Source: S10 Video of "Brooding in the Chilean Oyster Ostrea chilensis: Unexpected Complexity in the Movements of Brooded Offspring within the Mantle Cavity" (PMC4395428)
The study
The authors cut a 3-4 mm hole in the shell of adult oysters, insert a 2.5 mm endoscope tip, and film the mantle (pallial) cavity of brooding and non-brooding animals to see how food and brooded young are handled. Oysters sit in seawater with the microalga Isochrysis galbana (about 30,000 cells per ml).

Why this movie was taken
It is one of several recordings of a female brooding veligers, the late shelled larvae (6-7 weeks of incubation, mean shell size about 432 µm). It is a single circular endoscope view under white xenon light, with no fluorescent marker. Printed labels put anterior at left and posterior at right. The paper films gill lamellae (folded into plicae), dorsal and ventral food grooves, and labial palps, but no label names the structures in this view. No clock or scale bar is visible in the frames supplied; frame interval is not stated.

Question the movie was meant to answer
How do brooded veligers move within the mother's mantle cavity, and in which directions along the anterior-posterior axis?

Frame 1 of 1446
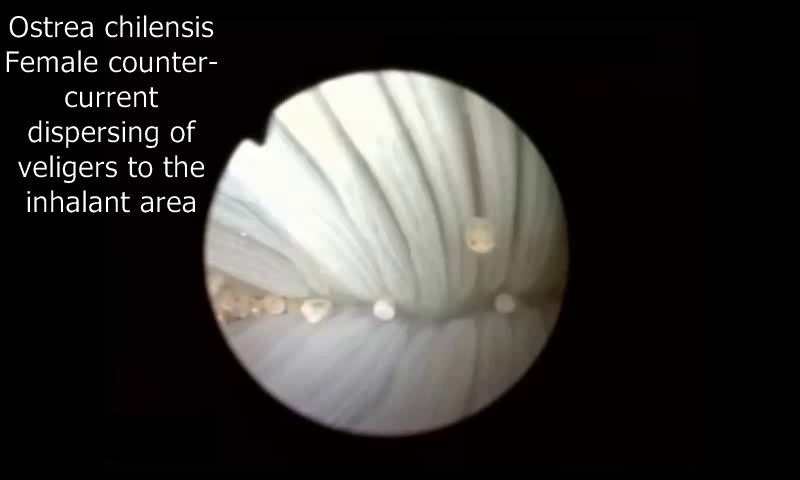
The mother's gill is both a feeding organ and a nursery, and shelled veligers are lying on it and along a groove. Pale, ridged gill sheets fan out on either side of the groove; the ridges are plicae, folds made of many ciliated filaments. The groove is probably a dorsal food tract at the base of the lamellae, although no label confirms this.

In oysters generally, lateral cilia on the filaments pump water through the gill, while frontal cilia carry captured particles to the dorsal and ventral grooves, which move them anteriorly to the labial palps. Veligers have a shell and a ciliated velum, so they could be carried by the mother's cilia and currents, swim themselves, or both. The movie asks which way they travel; the caption's "counter-current dispersing" toward the inhalant area is the authors' interpretation, which one frame cannot test.

For now, several veligers are crowded at the anterior end of the groove, and others are spaced out along it posteriorly. One lies away from the groove, over the plicae, with a small dark spot that may be pigment or gut contents. The brood therefore occupies both the groove and the lamellar face, but direction, speed and velar activity remain unknown.

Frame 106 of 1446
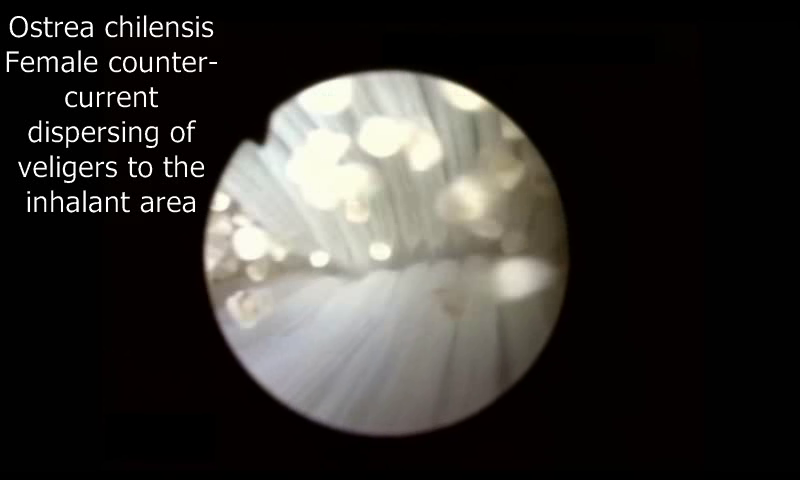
The brood switches abruptly from slow travel along the groove to mass suspension in the water over the gill. At first one veliger slides posteriorly along the groove while its neighbours and the plicae hardly shift, then stalls. That is opposite to the anterior food transport generally described in oyster grooves, so it probably swam with its velum or was carried by a local current; neither cilia nor velum are resolved.

The gill and its resident veligers then jerk anteriorly together, by about two larval widths, which is tissue or endoscope displacement rather than larval transport. The same larvae can be recognised across the jerk, so it is one continuous event. Soon after, many veligers appear above the lamellae, some blurred because they are close to the lens or moving. The plicae now look narrower and more tightly packed, suggesting gill contraction. A partial shell closure could compress the gill and flush larvae off it, but the valves are out of view. The groove still holds veligers. Most individuals cannot be followed through the surge, but one dark, blurred body over the opposite lamella, probably a larva near the lens, sweeps posteriorly, a first hint of the surge's direction.

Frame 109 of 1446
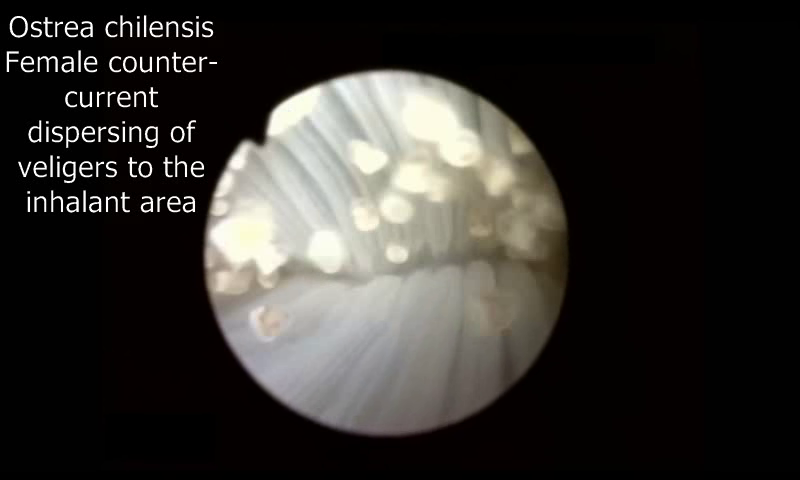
The surge is still stirring the brood: loose veligers are being redistributed over the gill while those near the surface move much less. Over these three frames, the suspended larvae change arrangement and blur almost completely, clearing part of the anterior lamella and forming a looser group farther posteriorly, while fresh veligers crowd the anterior end of the groove. This fits water sweeping many larvae posteriorly, but identities are too uncertain to measure a net flow.

Veligers near the groove and on the lamellae are easier to match, and they shift slightly posteriorly. The plicae seem to shift slightly the same way, so part of this is tissue or endoscope displacement. One faint veliger over the opposite lamella appears to go farther than the tissue, suggesting real transport.

The anterior plicae now look broader and more splayed, so the gill may be relaxing after compression. Such fast mass movement probably reflects bulk water flow more than ciliary carriage, though swimming may contribute.

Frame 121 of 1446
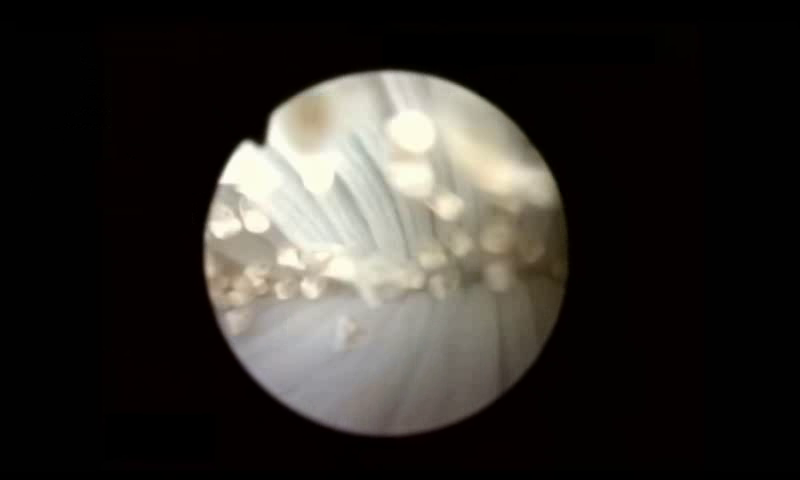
The veligers now travel posteriorly in an orderly stream, and some can be followed individually. The larva on the lamella beside the groove advances steadily while the plicae beneath it at first hardly move, so this is real transport; the gill shifts only later, adding to the apparent distance. A loose veliger over the opposite lamella also drifts posteriorly and toward the groove.

Along the groove, the crowd at the anterior end lengthens into a nearly continuous row reaching well posteriorly. Larvae advancing from the anterior end probably build most of it, although some may be dropping in from suspension. Blurred streaks at the posterior end suggest faster larvae close to the lens.

This sustained drift makes my earlier idea of a brief flush by gill compression less convincing. The direction opposes the anterior food transport known from oyster grooves, so veligers are probably swimming with the velum or riding a water current above the food-carrying cilia, but neither velum nor cilia are resolved.

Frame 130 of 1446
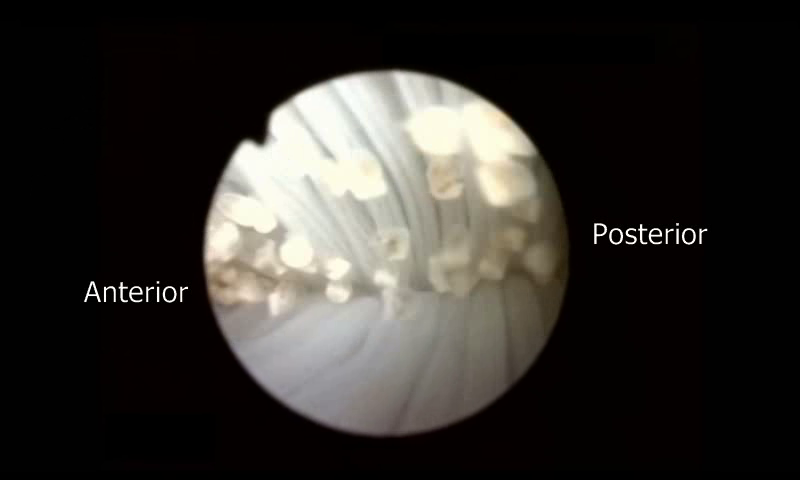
The veligers keep travelling posteriorly, but at different speeds, so the column stretches and breaks. After little change at first, the nearly continuous row along the groove opens into gaps that expose gill surface, while larvae still crowd the anterior end. That row was therefore a passing stream, not larvae settling there.

The larva on the lamella beside the groove again moves posteriorly, and this time edges toward the groove. Larvae just above the groove, including one with a dark interior that is probably gut, also advance, whereas one low in the groove lags. The nearby plicae shift less than the faster larvae, so this spread is real transport. Larvae close to the lens seem to move farthest, though perspective exaggerates their displacement.

Slower travel near the tissue would fit a posterior water current weakened by drag, or by groove cilia beating anteriorly. Velar swimming could also make individuals differ, and neither velum nor cilia are resolved.

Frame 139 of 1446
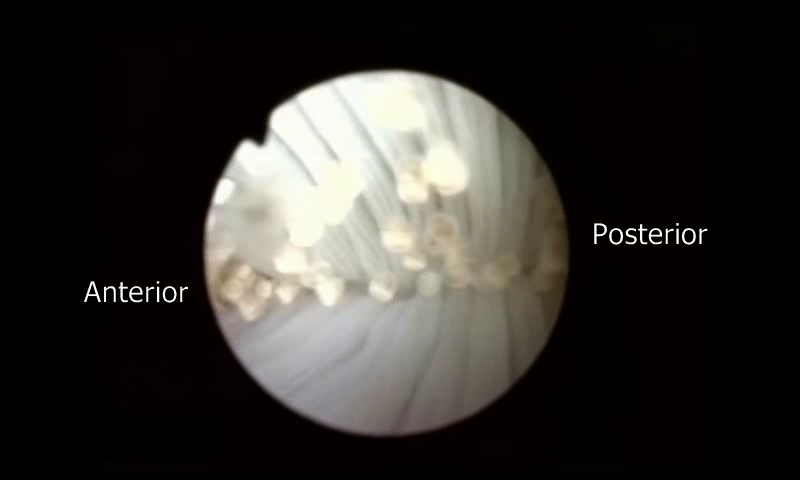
The posterior stream is being replenished, and it runs faster just above the groove than in it. A round veliger over the lamella beside the groove advances steadily, edging away from the groove, while larvae in the groove cover only about half that distance. The opposite lamella's folds barely move, so this is transport. The round larva looks only slightly larger than its groove neighbours, so closeness to the lens is unlikely to explain the whole difference. This strengthens the idea of a current slowed near tissue, or opposed by groove cilia.

Larvae nearest the lens leave posteriorly as others arrive from the anterior side, and the broken groove row partly refills while a clump persists anteriorly. One veliger with a dark curved mark seems to hold its place briefly while neighbours advance, perhaps through velar swimming or a local eddy. At first larvae and tissue freeze together, probably repeated frames rather than a pause in transport.

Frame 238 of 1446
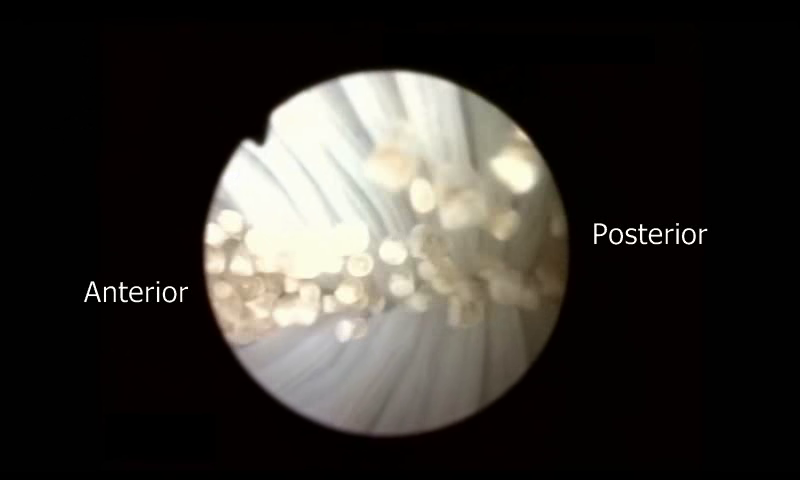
The brood keeps streaming posteriorly while it accumulates, so larvae arrive from the anterior side faster than they leave. The small anterior clump in the groove thickens step by step into a bank several veligers deep, spreading onto the adjoining lamella and slightly over the edge of the opposite one. The posterior groove, thinly stocked at first, fills as well. Near the groove, most larvae that can be matched between frames and do move travel posteriorly relative to the gill, and very few go anteriorly. Farther out, clusters above the plicae are repeatedly replaced, leaving bare gill between them, so the stream arrives in pulses.

The bank therefore probably reflects supply from a larger brood mass out of view anteriorly, plus slow travel near the tissue, more than larvae being carried back along the groove.

Suspended veligers appear variously as round, oval and narrow profiles, as expected of flattened shells seen from different angles; they are therefore not held in one orientation. Tumbling in the current or velar swimming would both explain this. Early on the gill jerks posteriorly by nearly a larval width, then relaxes anteriorly while its plicae splay. Posterior travel continues through both, so it does not depend on the gill being displaced one way.

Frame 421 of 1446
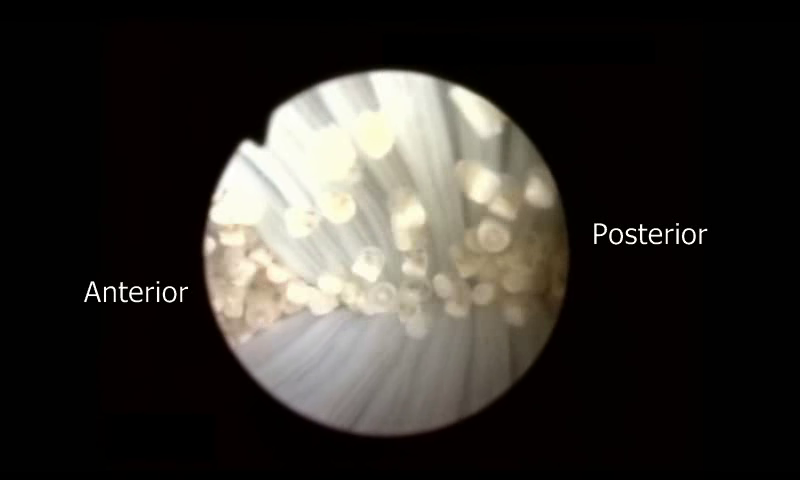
The brood goes through another cycle of clearing and resuspension, while larvae keep passing posteriorly along the groove margin. The loose clusters over the plicae first thin out, leaving three veligers close together on or just above the lamella. The trio roughly keeps its arrangement and drifts only slightly anteriorly, by about as much as the gill does, although larvae around it are rearranged. Posterior flow evidently does not sweep every larva along; the three may be sheltered near the tissue, in an eddy, or swimming against the current.

The gill then jerks anteriorly by about half a larval width, the field dims slightly, and enlarged veligers appear at once over the outer plicae. The gill springs back within a few tens of frames, but the water above the lamella goes on filling until larvae cover much of it. The timing would fit a small shell closure or gill twitch starting the lift-off, with currents, velar swimming or uneven supply sustaining it. One coincidence cannot prove that, and the valves are out of view. Near the end a second anterior jerk coincides with the first thinning.

The anterior bank has largely withdrawn from the lamella beside the groove, so that part was temporary storage. A dense group now also occupies the posterior groove, as the continuing posterior travel would produce, although individual routes were not traced.

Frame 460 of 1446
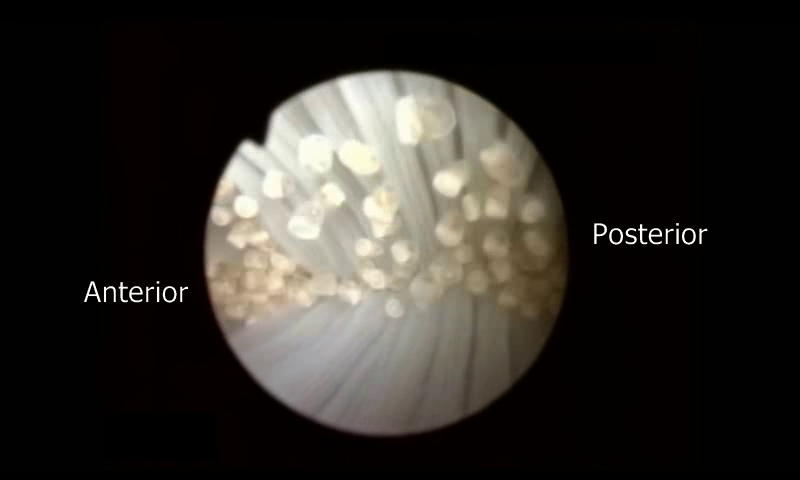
The larvae now separate into two layers: those well above the lamella almost hover, while those beside the groove still travel posteriorly. Several veligers over the lamella can be followed throughout, and a neighbouring pair holds nearly the same place while others gather around it and then spread apart. Two more posterior larvae drift slowly anteriorly, but both lamellae are sliding the same way, by one to two larval widths, so that drift is not evidence of anterior transport. The hovering larvae do not follow the gill, which shows that they float free of it.

The opposite lamella's posterior folds move farther than its anterior ones, so its plicae draw closer together. This suggests gradual gill contraction, perhaps with slower pumping, although the endoscope view could also have tilted.

The hovering larvae turn as they hang. One narrow profile opens out to show a translucent rounded lobe beside its dense body, which could be an extended velum, a tilted shell or an overlapping second larva. Slack water, an eddy or swimming against the current could each hold them there.

Closer to the groove, larvae are rearranged faster. The anterior bank thickens and spreads back onto the lamella, and the packed posterior group loosens over the plicae, so both remain exchangeable stores.

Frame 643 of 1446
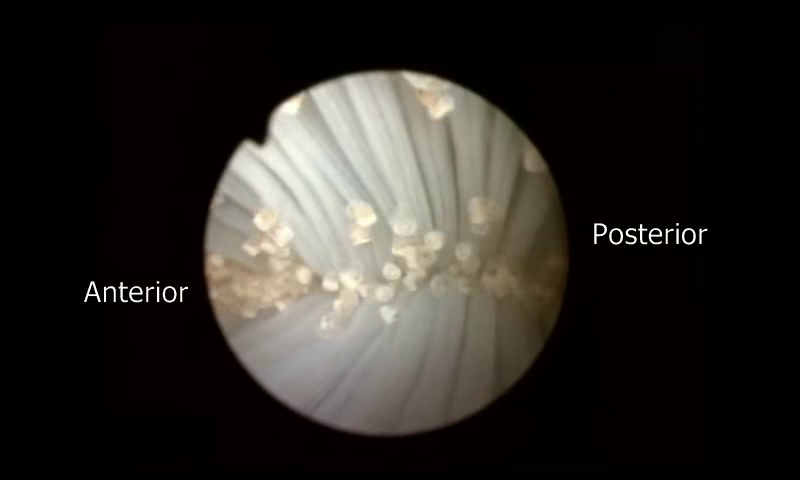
The brood drains out of the water over the lamella while a posterior stream persists in and just above the groove. Many larvae there can be matched between frames, and most that move go posteriorly relative to the plicae, advancing about one larval width every 10-20 frames. The posterior travel seen earlier has therefore slowed and narrowed to the groove margin, rather than stopped. This opposes the anterior food transport known from oyster grooves, so a current or velar swimming must here outweigh any carriage by groove cilia.

Farther out, the scattered hovering veligers first gather into a loose file reaching from the groove out over the plicae. Larvae look larger farther from the groove, so the file probably rises through the water toward the lens. It then breaks up, leaving the outer plicae nearly bare. The gill makes two last anterior shifts early in this thinning and then stays with its plicae closer together than before. Contraction may therefore contribute to clearing, although some larvae may simply have sunk, been drawn back or left the view.

The anterior bank shrinks and the posterior group thins and partly refills, as expected if the stream feeds one from the other.

Several veligers briefly appear as pale rings, one with a bright centre. This could be a velum seen face-on, or a translucent shell, so active swimming remains plausible but unproven.

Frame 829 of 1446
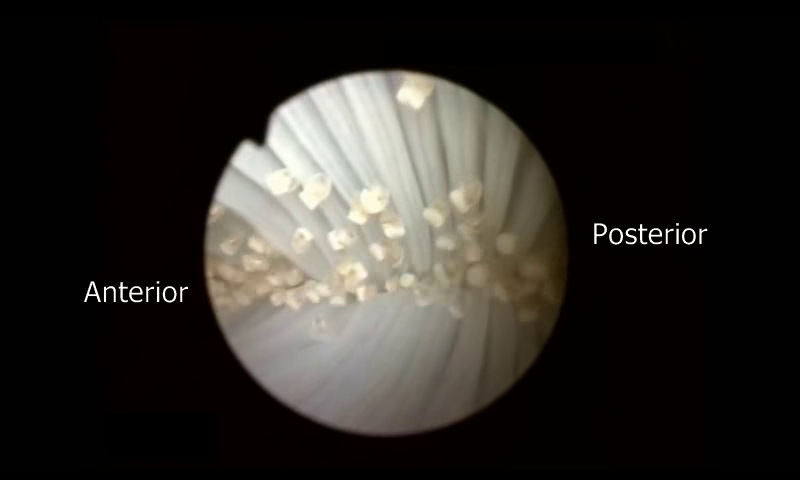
The posterior stream along the groove first strengthens and then dies away, while some larvae lift over the lamella and come to hover. For much of this interval the larvae in and just above the groove advance posteriorly by about one larval width every 10-20 frames, past plicae that creep slightly the other way. Over the anterior and middle lamella, a few larvae drift posteriorly more slowly and then stall. Toward the end the groove larvae slow too, so whatever drives the stream is weakening; a fall in pumping, a change in currents or less swimming would all fit.

Larvae close the mid-groove gaps into a continuous row, more appear above the inner plicae, and the groove row later thins. This fits larvae lifting out of the groove, although supply from outside the view could contribute. The refill is modest, and the outer plicae stay mostly bare.

By the end, an anterior pair, a mid-lamella cluster and a large larva over the outer plicae keep nearly the same places while some change outline from rounded to angular. They probably turn where they hover, in slack water or an eddy, or by velar swimming.

One dark-spotted veliger on the opposite lamella stays almost fixed throughout, so it is probably resting against the tissue. The gill shows no sudden jerk, so this modest lift-off needs none.

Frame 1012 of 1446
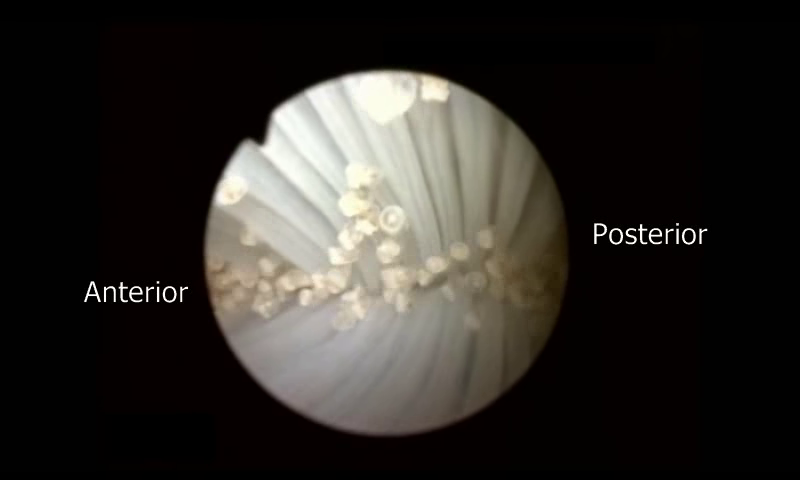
The larvae over the mid-lamella now tend to move anteriorly, while those beside the groove lose their net direction: posterior travel there has dwindled to a mixture of both. The anterior movement is real, because the gill itself swings slowly posteriorly beneath it and its plicae partly spread again.

The anterior pair, which had been hovering, glides anteriorly and away from the groove, then halts, turns back and descends toward the groove, where at least one of the two joins the larvae at its margin. A dark-spotted larva below the pair also glides anteriorly and away from the groove. After the three cross, one large spotted larva remains, probably this one risen toward the lens, and it slides anteriorly to the edge of view. Travel out, back and down fits a recirculating eddy, although velar swimming could also turn larvae around.

The mid-lamella cluster holds its place, then drifts slightly anteriorly as larvae gather into a file reaching back to the groove, leaving the posterior plicae largely bare. The large larva over the outer plicae scarcely moves. The spotted veliger on the opposite lamella creeps posteriorly, but only about as far as the tissue under it, so it is carried with the gill rather than by a current.

The groove stays occupied, so it may exchange larvae with these paths. A translucent ring with a bright centre could be velum or shell.

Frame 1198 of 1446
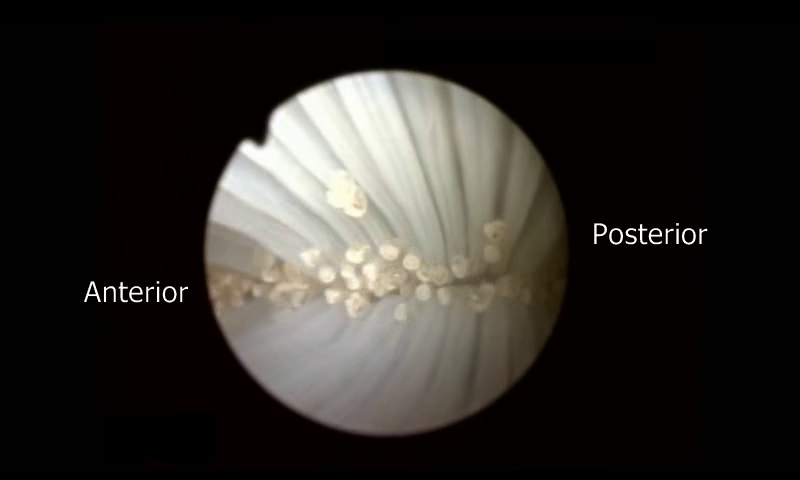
Net transport has now reversed: larvae in, beside and above the groove mostly travel anteriorly, and the water over the lamella clears. The clearest case is a large veliger that enters over the posterior plicae and crosses most of the lamella anteriorly, passing several folds while the gill hardly moves. Smaller larvae nearer the groove go the same way more slowly, about one larval width every 20-40 frames late in the interval. This matches the direction of ciliary food transport known from oyster grooves, so groove cilia may now dominate as the opposing flow fails. However, larvae well above the groove also move anteriorly, so the water itself has probably changed direction.

The large larva over the outer plicae disappears early, and its angular neighbour lingers before slipping out of view. A concentric ring-shaped veliger first holds its place, then moves slightly away from the groove and anteriorly, probably rising. A similar pale ring later appears farther anteriorly and is gone by the end, but cannot be matched to it.

The file nearer the groove breaks up into a band along the groove. A small clump above mid-lamella stays nearly fixed as its neighbours depart, so it may be trapped in slack water, held by mucus or swimming in place. The posterior group swells, then thins, exposing the groove, as anterior travel would produce. The plicae show no obvious squeeze, so this clearing probably reflects changed currents or swimming.

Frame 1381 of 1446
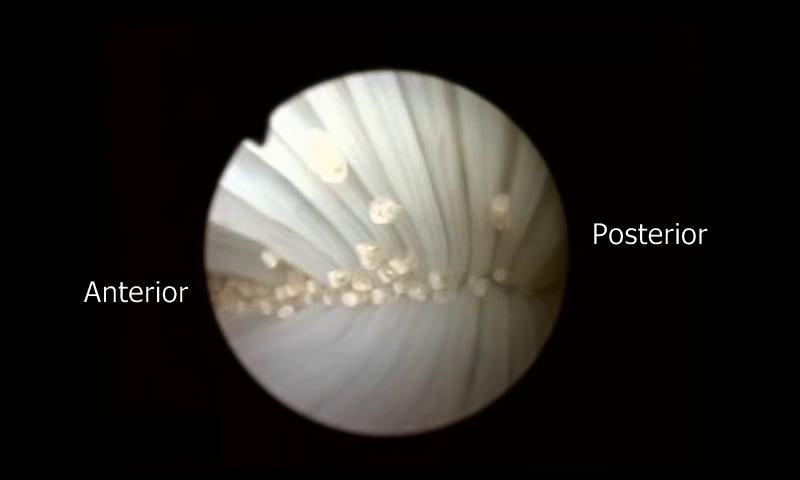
Anterior transport continues beside and above the groove, and the posterior groove drains. Larvae just above the groove that move relative to the plicae mostly go anteriorly, while those deep in the groove shift both ways. Late on, one veliger can be followed continuously: it appears blurred over the posterior plicae, then comes into focus as it glides anteriorly, crossing several plicae to reach mid-lamella while the gill stays almost still. This confirms free transport through the water, because cilia of the filaments would carry it along the plicae, not across them.

The mid-lamella clump creeps steadily away from the groove and slightly anteriorly, by about its own length. It stays together as it goes. Its track parallels the plicae, which shift much less, so mucus-bound larvae carried by filament cilia would fit. It also brightens and loses detail, so it may instead be rising toward the lens in an upwelling. A pair over the posterior plicae drifts away from the groove too, but less.

Few larvae otherwise leave the groove margin, so the outer water stays clear. The posterior groove ends sparsely occupied while the anterior row is well stocked, as net anterior carriage would produce, though posterior loss could contribute. The slow outward creep and the faster anterior glides suggest several transport paths rather than one current.

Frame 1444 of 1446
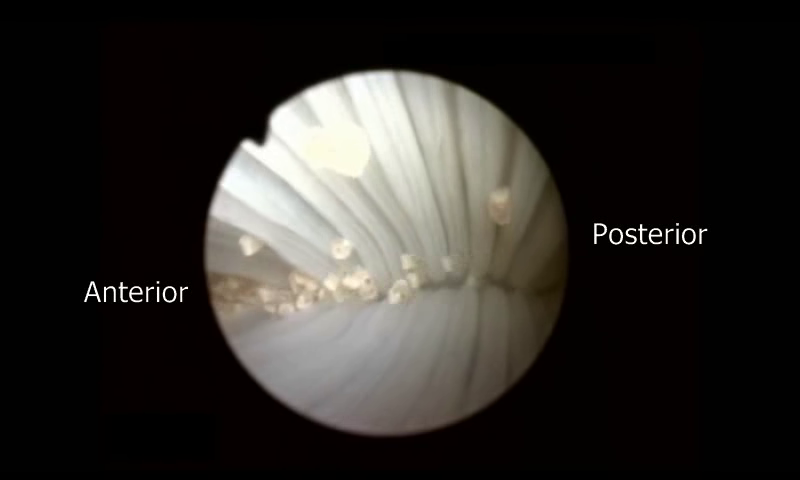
The veligers in the posterior groove now travel anteriorly, supporting anterior carriage as one reason this stretch is emptying. Two spaced larvae there barely move at first, then advance by several body lengths while the plicae shift far less; by the end the posterior groove is nearly bare and larvae are packed farther anteriorly. This matches the direction of ciliary food transport known from oyster grooves, so groove cilia probably help carry them, though cilia remain unresolved.

Over the lamella, the mid-lamella veliger drops anteriorly and toward the groove, then stalls just above it. A smaller larva near the anterior bank goes steadily anteriorly but away from the groove, while the posterior pair barely moves. The outer clump stops creeping outward, broadens and brightens without detail, so rising toward the lens now seems likelier than carriage by filament cilia.

Set against the earlier posterior stream, this shows transport both ways, with larvae moving between groove and overlying water. How much velar swimming contributes remains unknown.

